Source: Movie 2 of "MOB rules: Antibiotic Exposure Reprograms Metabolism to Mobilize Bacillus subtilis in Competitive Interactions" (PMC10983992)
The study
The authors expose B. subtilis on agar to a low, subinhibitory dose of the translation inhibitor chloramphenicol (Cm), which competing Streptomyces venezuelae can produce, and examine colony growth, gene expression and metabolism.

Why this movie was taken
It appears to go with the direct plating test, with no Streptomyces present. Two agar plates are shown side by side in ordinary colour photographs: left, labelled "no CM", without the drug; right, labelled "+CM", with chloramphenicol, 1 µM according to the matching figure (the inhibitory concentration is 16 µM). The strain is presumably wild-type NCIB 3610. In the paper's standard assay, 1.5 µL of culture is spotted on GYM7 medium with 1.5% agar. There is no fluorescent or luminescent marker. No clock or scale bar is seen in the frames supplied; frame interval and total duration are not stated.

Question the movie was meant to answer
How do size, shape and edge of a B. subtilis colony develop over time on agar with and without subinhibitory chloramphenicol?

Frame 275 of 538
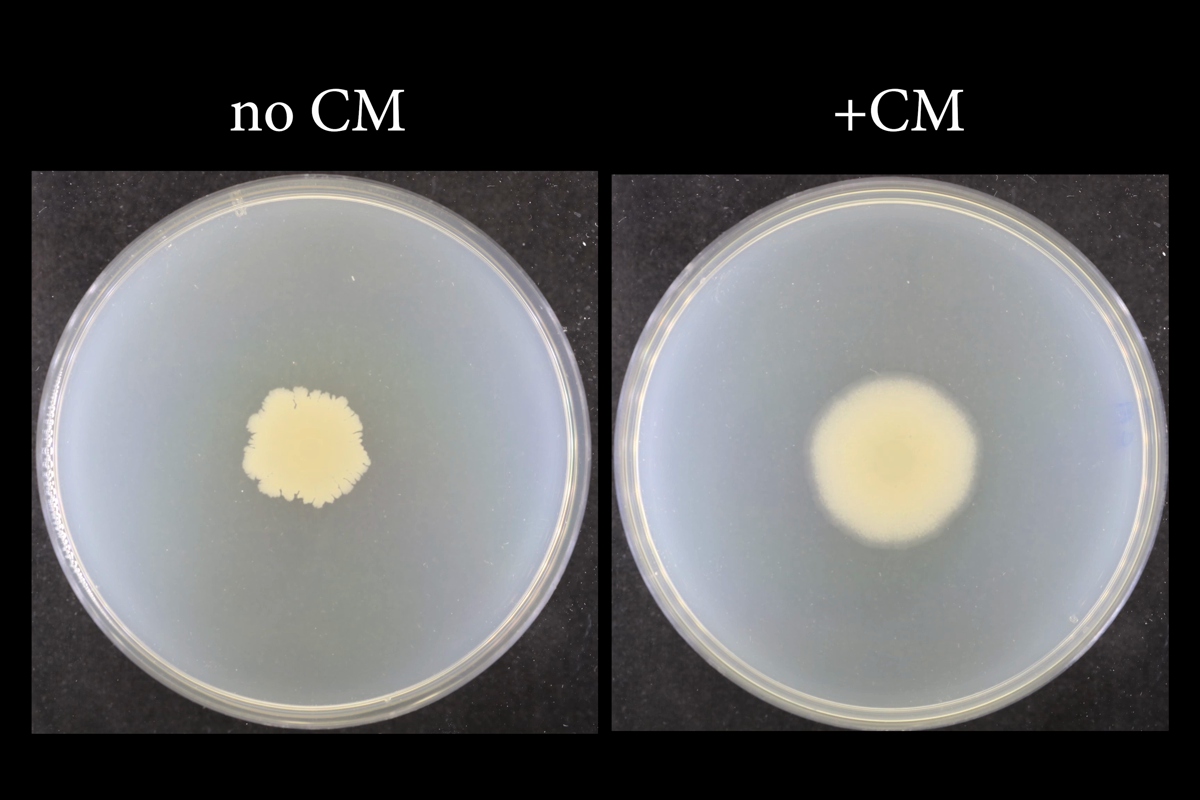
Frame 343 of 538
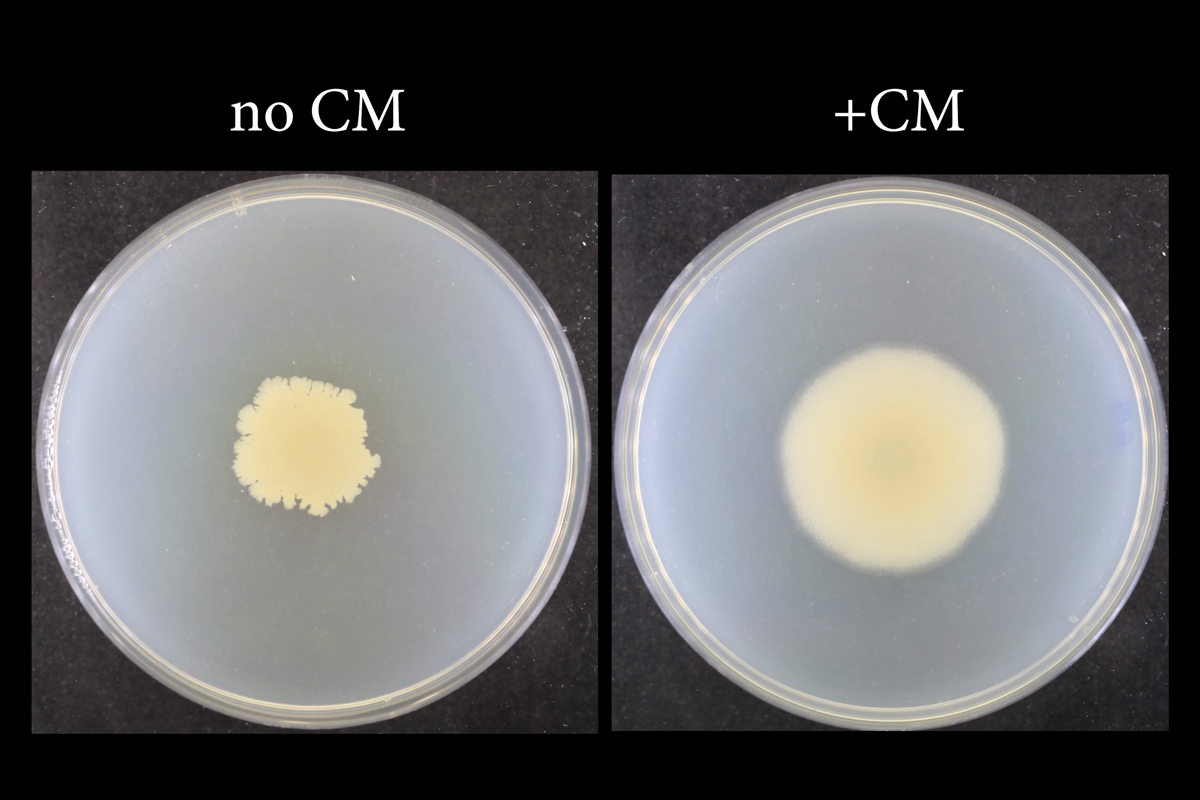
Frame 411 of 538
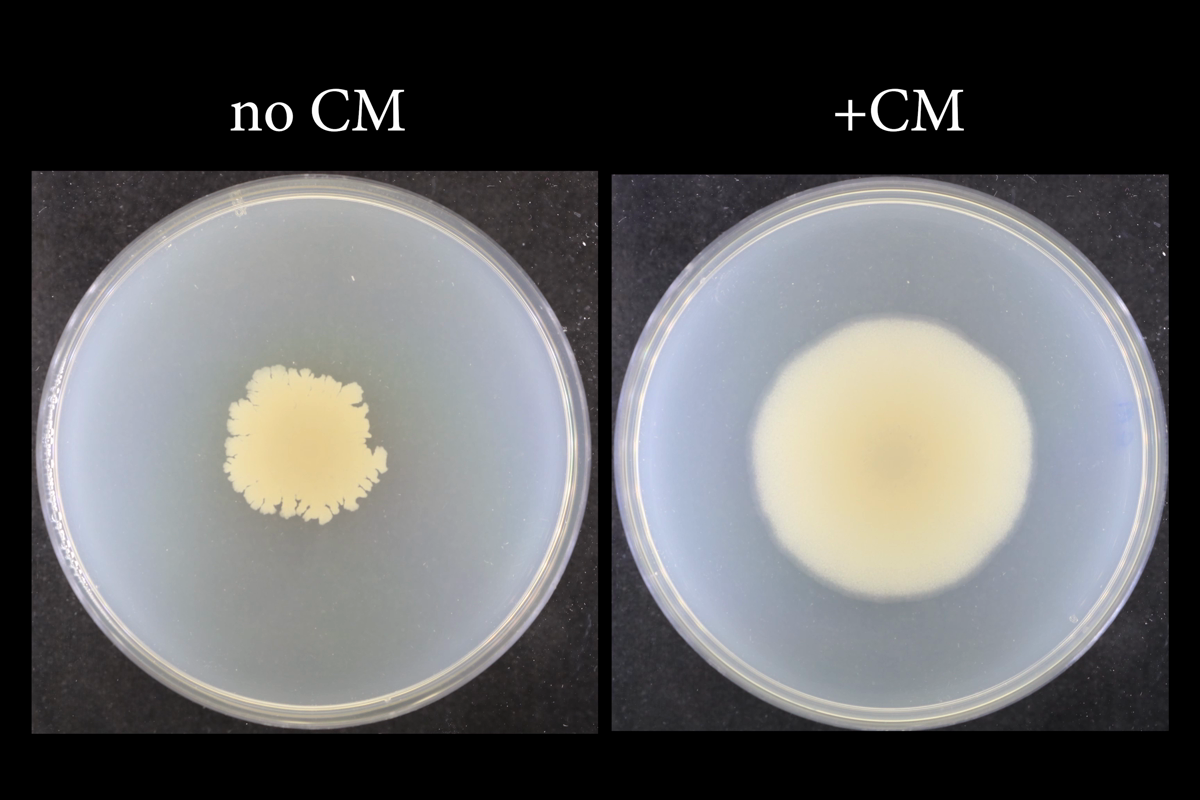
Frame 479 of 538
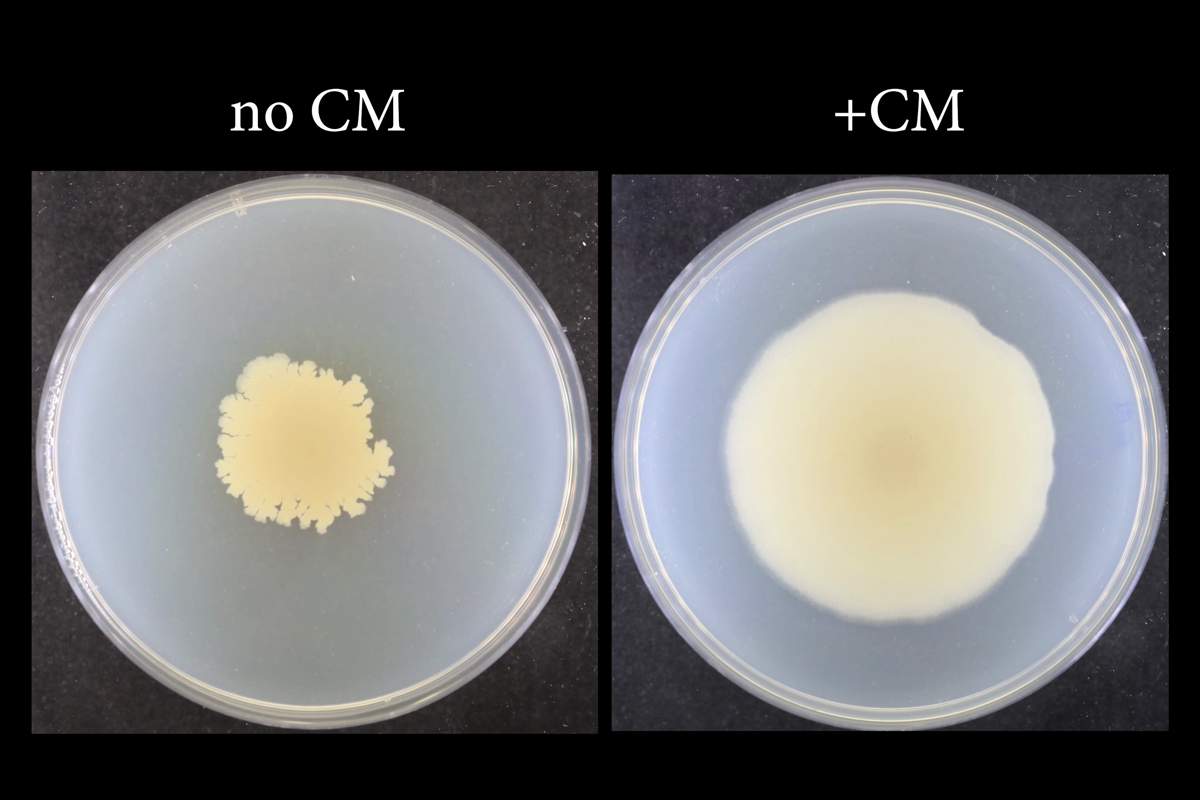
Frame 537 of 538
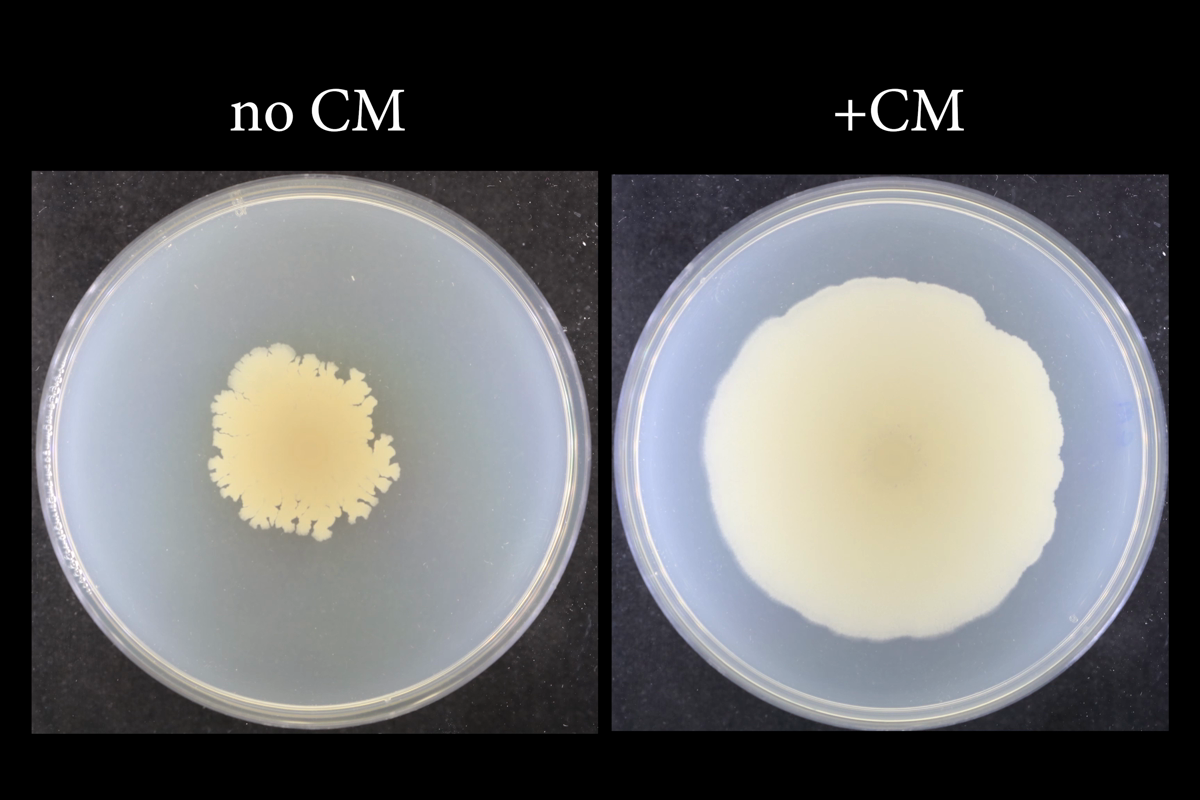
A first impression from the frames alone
Shallow flat stretches of the treated front foretell where it later breaks. Frames: the treated outline is not a perfect circle. Flattened stretches persist at nearly fixed angles over many frames; one sharpens into the first notch from about frame 456, and another, on a different flank, appears to become a second notch by frames 506-537. Inference: slow sectors may be inherited, through lineages, through local agar wetness, or through film thickness set during the earlier finger stage. The late loss of coherence would then have an early, predictable origin.

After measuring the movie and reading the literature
Early flats hint at notch places, not depth
On one plate with a trace of antibiotic, seven of eight faint early flat stretches of the spreading bacterial colony lay close to later notches, but only three of the eight clearly deepened; a second plate did not support the forecast of later slowing, and notches came where the soft edge turned sharp early.

The claim is that shallow flats in the chloramphenicol-treated front foretell where it later breaks. The decisive tests, lineage marking, re-spotting and replicate plates, cannot be run here; there is one treated plate in this movie. I traced its edge at every degree. The dish drifts 0.1 px or less, and traces follow the visible edge.

The reader's stated refuting test goes mostly against the claim: early local speed does not predict later speed (r = -0.03 to 0.08) until about frames 399-445, just before the break. Whole early shape does not predict it either. In finer detail, shape at 291 against new retardation is r = 0.22, or 0.15 (p = 0.27) without the 55-degree sector.

A test of place, run on review, is kinder. The flats are real and hold their angles (r = 0.83 from 291 to 399). Seven of eight early dents lie within 6 degrees of a final notch (2.9 by rotation, p = 0.008), though this counts dents merely carried forward. Only three of eight deepened by 2 px or more, and 4 of 10 notches had an early dent of 1 px (p = 0.075). The second deepest notch, at 347 degrees, had none; the deepest flat, at 318, became a middling notch. So place is weakly forecast, depth is not.

What goes with notching is a change in the edge. From about frame 440 the diffuse margin turns sharp and slow, right side first. Notch centres sharpen before their flanks in 8 to 10 of 10, depending on the cut. Width and radius share one edge, and radial width is biased on slopes, so cause is untested. I infer that the end of sliding amplifies whatever dents it meets.

One lead: at frames 165-210 the darkest gap trapped between merging fingers sits at 54 degrees, one degree from the deepest notch. It is post hoc, one notch, and several matching tests fail.

Movie 3's PpdhA-lux plate repeats persistent flats, not the forecast: its sharpest notch (39 degrees) has no dent before about frame 501, and fine shape against later growth is r = -0.38 to 0.04. The no-drug colony also keeps its outline, so persistence is not special to the drug.

The source text read does not mention this; Figure 8 shows late scalloping, Figure 10 draws a round treated colony. Lasting kinks behind obstacles are known.

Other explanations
A. Inherited or lineage-based slow sectors (about 8%). Needed tests (two-colour seeding, re-spotting) cannot be run. For: fixed angles. Against: no early to late speed correlation; no radial brightness streak behind the 55 deg dent (27th-64th percentile).
B. Finger-stage origin through a trapped gap (about 20% as a contributor). For: of gaps left between fingers, the darkest at frames 165-210 is at 54 deg, 1 deg from the deepest notch; gap darkness vs late retardation at 190 r = -0.55 (p 0.008); distance-weighted notch-to-gap match p 0.017. Against: post hoc, n = 1 notch; masking 40-70 deg gives p 0.18-0.20 at 190-210; unweighted match p 0.078; top-1 p 0.083, top-3 p 0.18, top-12 p 0.16 (top-2, 5, 9 p 0.04-0.05); at frame 150 the darkest gap is at 275; the strong 20 deg gap has no notch; the dent averaged only -0.9 px in 230-390.
C. Agar speck, wetness or film thickness (about 5%). No distinctive speck where the 55 deg notch starts; wetness and film thickness untestable.
D. Drift, lighting or segmentation artefact (about 2%). Drift 0.1 px or less; traces follow visible edges.
E. Chance reuse of angles plus carried-forward offset (about 20%). For: final notches include old dents by construction; 5 of 8 early dents barely changed. Against: rotation p 0.008, uncorrected for the many choices tried.

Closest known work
Nearest: PMC4690605 (opened, passages): obstacles leave a kink in an expanding front that persists over long distances and slowly heals under constant speed. Same: long-lived front distortion at a fixed place. Differs: phage T7 on E. coli, imposed obstacles. Left as new here: at one angle a nearly healed dent deepened again as the sliding edge turned sharp and slow.
PMC6513619 (opened, passages): surface roughness pins stretches of E. coli fronts. Differs: imposed roughness, no early-to-late forecast.
PMC5821984 (opened, passages): ~1 uM chloramphenicol induces B. subtilis sliding, with 72 h movies; no edge analysis in the passages read.
PMC4403855 (opened, passages): sliding B. subtilis passes through dendrites, petals and rays without genetic change. Differs: MSggN medium, no antibiotic, no angular forecast.
Not opened, abstract openings only: PMC10783106, PMC11416667, PMC13689557.

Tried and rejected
Early speed as predictor: none until about 399-445; several increment pairs were negative, e.g. 230-291 vs 291-399 r = -0.51. Early shape against width at 445: r = -0.26. Early width at 399 against late advance: r = 0.58, p 0.14. Shared plate direction between movies 2 and 3: r = -0.12 to -0.27, although both have an upper-right notch (55 and 39 deg). Radial streak: none; agar speck: none seen. First movie 3 segmentation caught the caption and was discarded, then repaired. Two scripts failed on a filter option. Many frames, modes, masks and cuts were tried without correction, so p values of 0.01-0.05 are weak.

